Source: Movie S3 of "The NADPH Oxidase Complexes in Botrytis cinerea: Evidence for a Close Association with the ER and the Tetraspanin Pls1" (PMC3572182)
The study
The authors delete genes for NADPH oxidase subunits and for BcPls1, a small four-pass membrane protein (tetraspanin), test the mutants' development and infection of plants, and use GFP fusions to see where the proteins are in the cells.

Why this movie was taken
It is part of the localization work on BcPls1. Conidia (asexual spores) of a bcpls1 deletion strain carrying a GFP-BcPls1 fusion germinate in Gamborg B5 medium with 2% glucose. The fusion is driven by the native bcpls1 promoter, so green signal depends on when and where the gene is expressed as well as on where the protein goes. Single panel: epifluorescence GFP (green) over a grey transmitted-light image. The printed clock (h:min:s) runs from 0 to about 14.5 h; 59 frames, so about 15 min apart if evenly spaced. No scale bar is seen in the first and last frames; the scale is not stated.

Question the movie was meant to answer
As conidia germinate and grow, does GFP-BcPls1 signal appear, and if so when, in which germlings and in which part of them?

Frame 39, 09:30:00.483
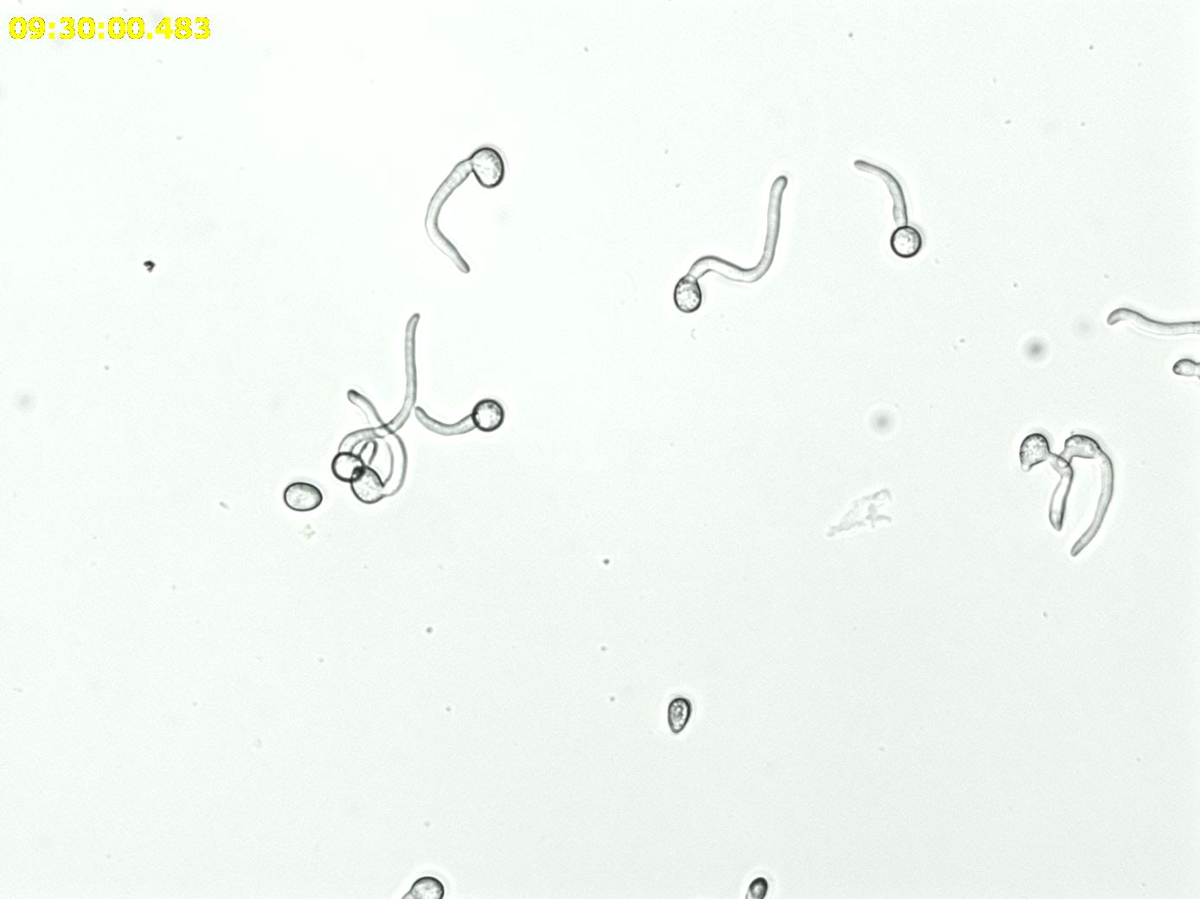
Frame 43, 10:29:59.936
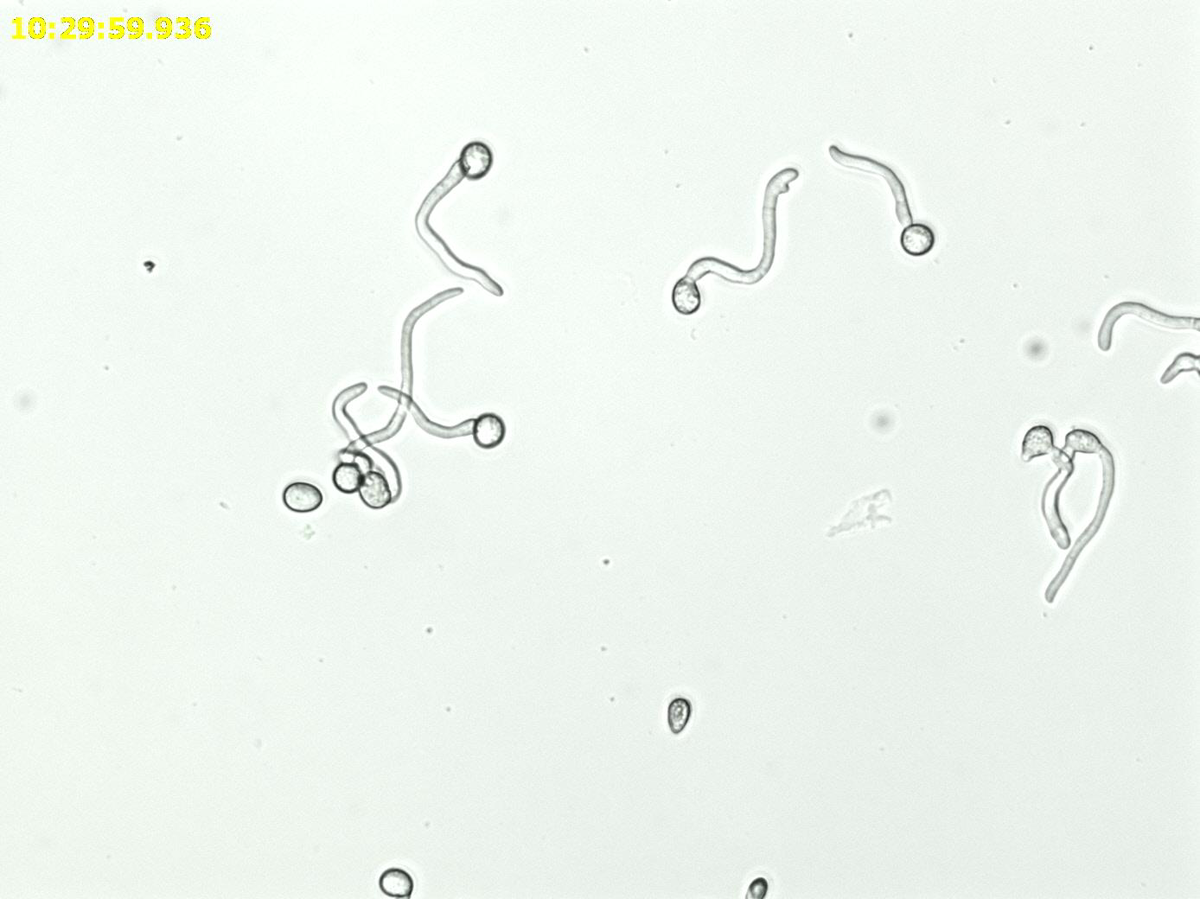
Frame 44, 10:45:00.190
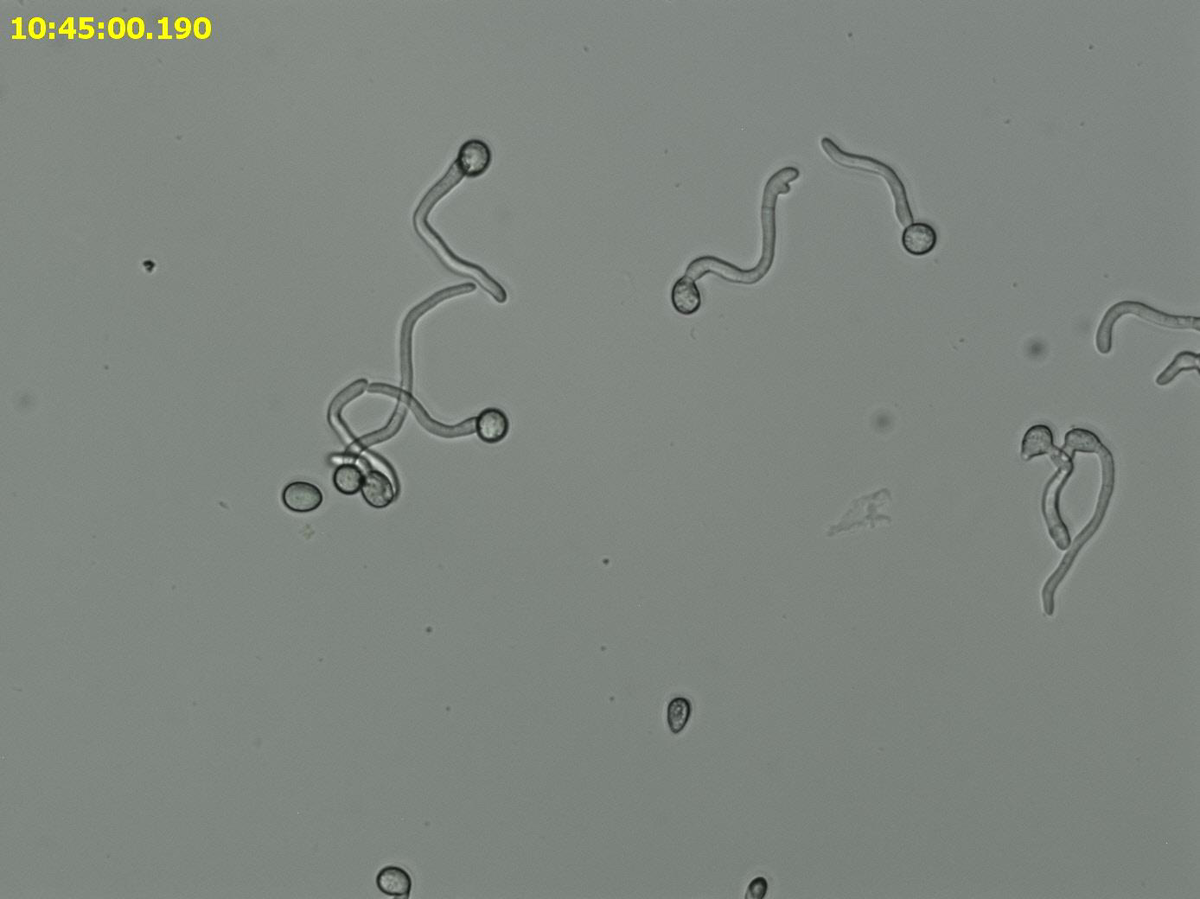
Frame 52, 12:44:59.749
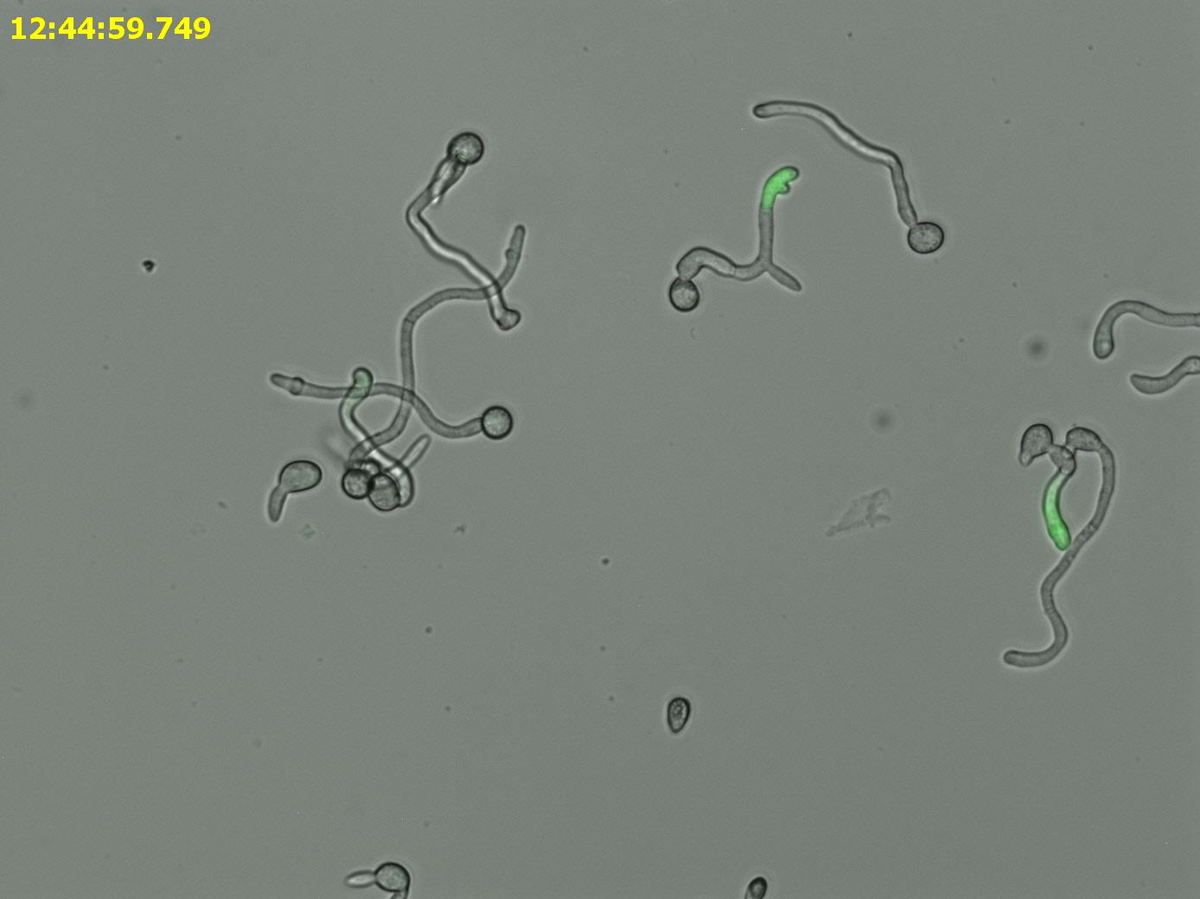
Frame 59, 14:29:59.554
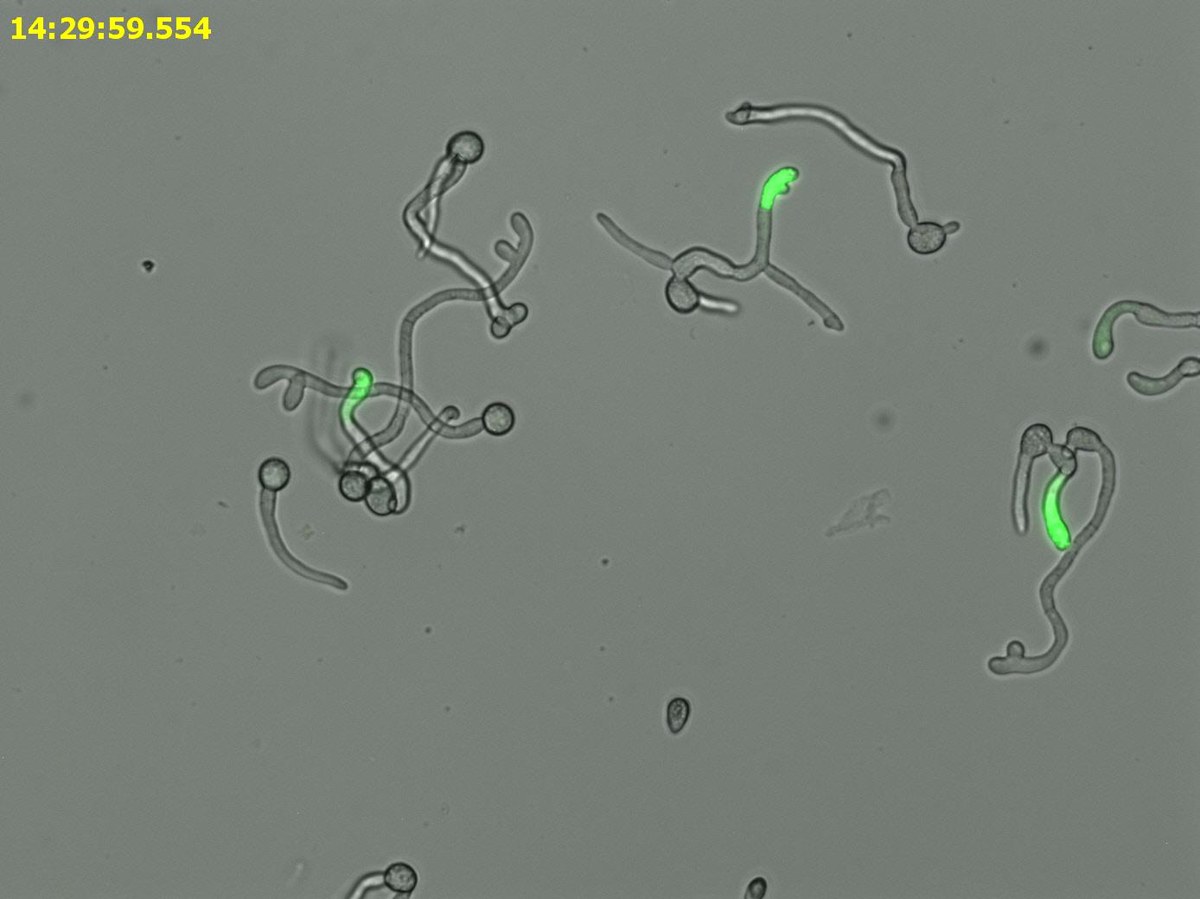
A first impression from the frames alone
An apical cell is walled off first and only then fills with GFP-BcPls1, with a sharp boundary at the probable septum. Seen: a cross-line appears at about 10:30, signal starts at about 11:15 on the apical side only, and by 13:30 only a trace lies behind the line. Established: septa of filamentous ascomycetes usually keep a pore, so neighbouring compartments normally share cytoplasm. Inference: the pore is plugged, or an apical nucleus has its own expression program, or the membrane protein is retained. The order (septum, then expression) suggests that compartmentation may license differentiation rather than follow from it.

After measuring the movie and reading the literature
Walled-off fungal tip cell lights up later
In one of four clearly glowing tips of germinating gray mold spores, a cross-wall is seen behind the tip about 45 minutes before a tagged membrane protein becomes visible on the tip side, but the tip had already begun to change shape before the wall, and a faint signal later appears behind it.

In one gray mold germling a cross-wall becomes visible behind the tip before GFP-BcPls1 does. That order is clear in only 1 of 4 main glowing tips, and the experiments that would show cause (wall stain, cytosolic marker, promoter reporter, septation mutant) cannot be done on this movie.

For the named tip the first reader's description holds. The cross-line is not seen at frames 41-42, is seen at 43 (10:30), and stays. Green excess is zero at 44-45, just detectable at 46 (11:15), then climbs. Frames 27-43 are over-exposed, but 44-45 are normal and show line without signal. At frame 50 the signal is about 33 units ahead of the line and zero 20 pixels behind.

Several measurements go against the larger reading. The tip was already lobed at frames 40-41, before the line, and was static by 44, so the wall does not come before visible differentiation. From frame 54 a faint signal that declines with distance appears behind the wall, while background beside the hypha stays near zero; its far end is close to the noise patches elsewhere. This could be slow passage, weak local expression or, less likely, image spread. Among the other glowing tips, the lower right is compatible with wall-first, the left shows no resolvable wall, and the right-edge tip lights up as a gradient spreading back with no clear wall. Two other hyphae with clear cross-walls stay dark in the same map that finds every positive, so a wall is not sufficient.

The two other movies carry GFP-BcNoxR, so repetition is not testable there.

The simplest account is expression in a differentiating tip compartment of a membrane protein that mostly stays where it is made. That part is inferred. Pore plugging is plausible from Aspergillus but untested here. Delays in GFP maturation and detection mean expression may have begun before the wall was visible.

The source paper already reports the core: BcPls1 only in the last thickened compartments of some hyphae, a boundary at a septum with a non-fluorescent pore (Fig. 8A), and a final compartment described as a separated unit sealed by the first septum. What remains new, in the passages read, is one timed example and a late faint signal that qualifies the word sealed. Many more tips, with a septum stain and a cytosolic marker, would be needed before claiming more.

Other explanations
Not mutually exclusive with the best explanation.
1. Pore plugged (about 30%). For: steep step; plugging of about half of the most apical septa in Aspergillus (PMC5519613). Against: later signal behind the line. Untested: a membrane protein does not report cytosolic mixing.
2. Septation licenses or triggers expression (about 5%). For: order in 1 of 4 apices. Against: lobing precedes the line; right-edge apex lacks a resolved line; 2 septate dark hyphae. GFP maturation and detection lag mean the promoter may have started before the line.
3. Line is not a septum (about 5%). For: no wall stain; dip is weak in some frames. Against: spans the hypha, persists to frame 59, coincides with the step; paper images a septum at such a boundary.
4. Order created by over-exposure (under 3%). Against: frames 44-45 are normal and show line without signal.
5. Signal behind the line is optical or compression spread (about 15%). For: blocky chroma, small patches of 4.5-6.2 elsewhere, clipped lobe. Against: interior raised while beside the shaft is about zero at equal distance.
6. Autofluorescence of an arrested tip (about 7%). For: growth stopped; no untransformed control movie. Against: structured confocal signal in the same strain.

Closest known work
Nearest: PMC3572182 (opened; source): same strain and movie, same restriction at the septum, same sealed-unit reading. Left as new: timing in one apex and late faint signal behind the line.
PMC5519613 (opened; Aspergillus niger): apical septa open or plugged, linked to heterogeneity between compartments; no Pls1 or appressorium.
PMC6589725 (opened; Epichloe festucae PlsA): septa at the base of expressoria cited, septin ring missing without PlsA; no septum-versus-expression order in passages read.
PMC2278132 (opened): goes against strict appressorium-specific expression in a relative: MgPLS1 mRNA similar in spores, appressoria and infected leaves, and not lower in mycelia.
PMC5611593 (opened; Botrytis Nox update): BcPls1 as putative NoxB adaptor, link described as weak; no septum timing in passages read.
PMC10023807, PMC5656841 (not opened; abstracts only): septal pore closure.

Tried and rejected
Exposure jump as cause of the order: rejected. Signal behind the line as simple halo: disfavoured by the beside-shaft control, not fully excluded near the line or at the far end. Timing septa in the other three apices: left has no visible line at its boundary, right edge has no clear line and shows a gradient, lower right is obscured by overlap. Septum score at frame 40 and tip tracker at frames 43, 51, 53 and 59 failed and were not used. GFP-BcNoxR movies: signal in conidia and whole germ tubes, septa not resolved; a different protein, so no test of permeability or of Pls1 timing.

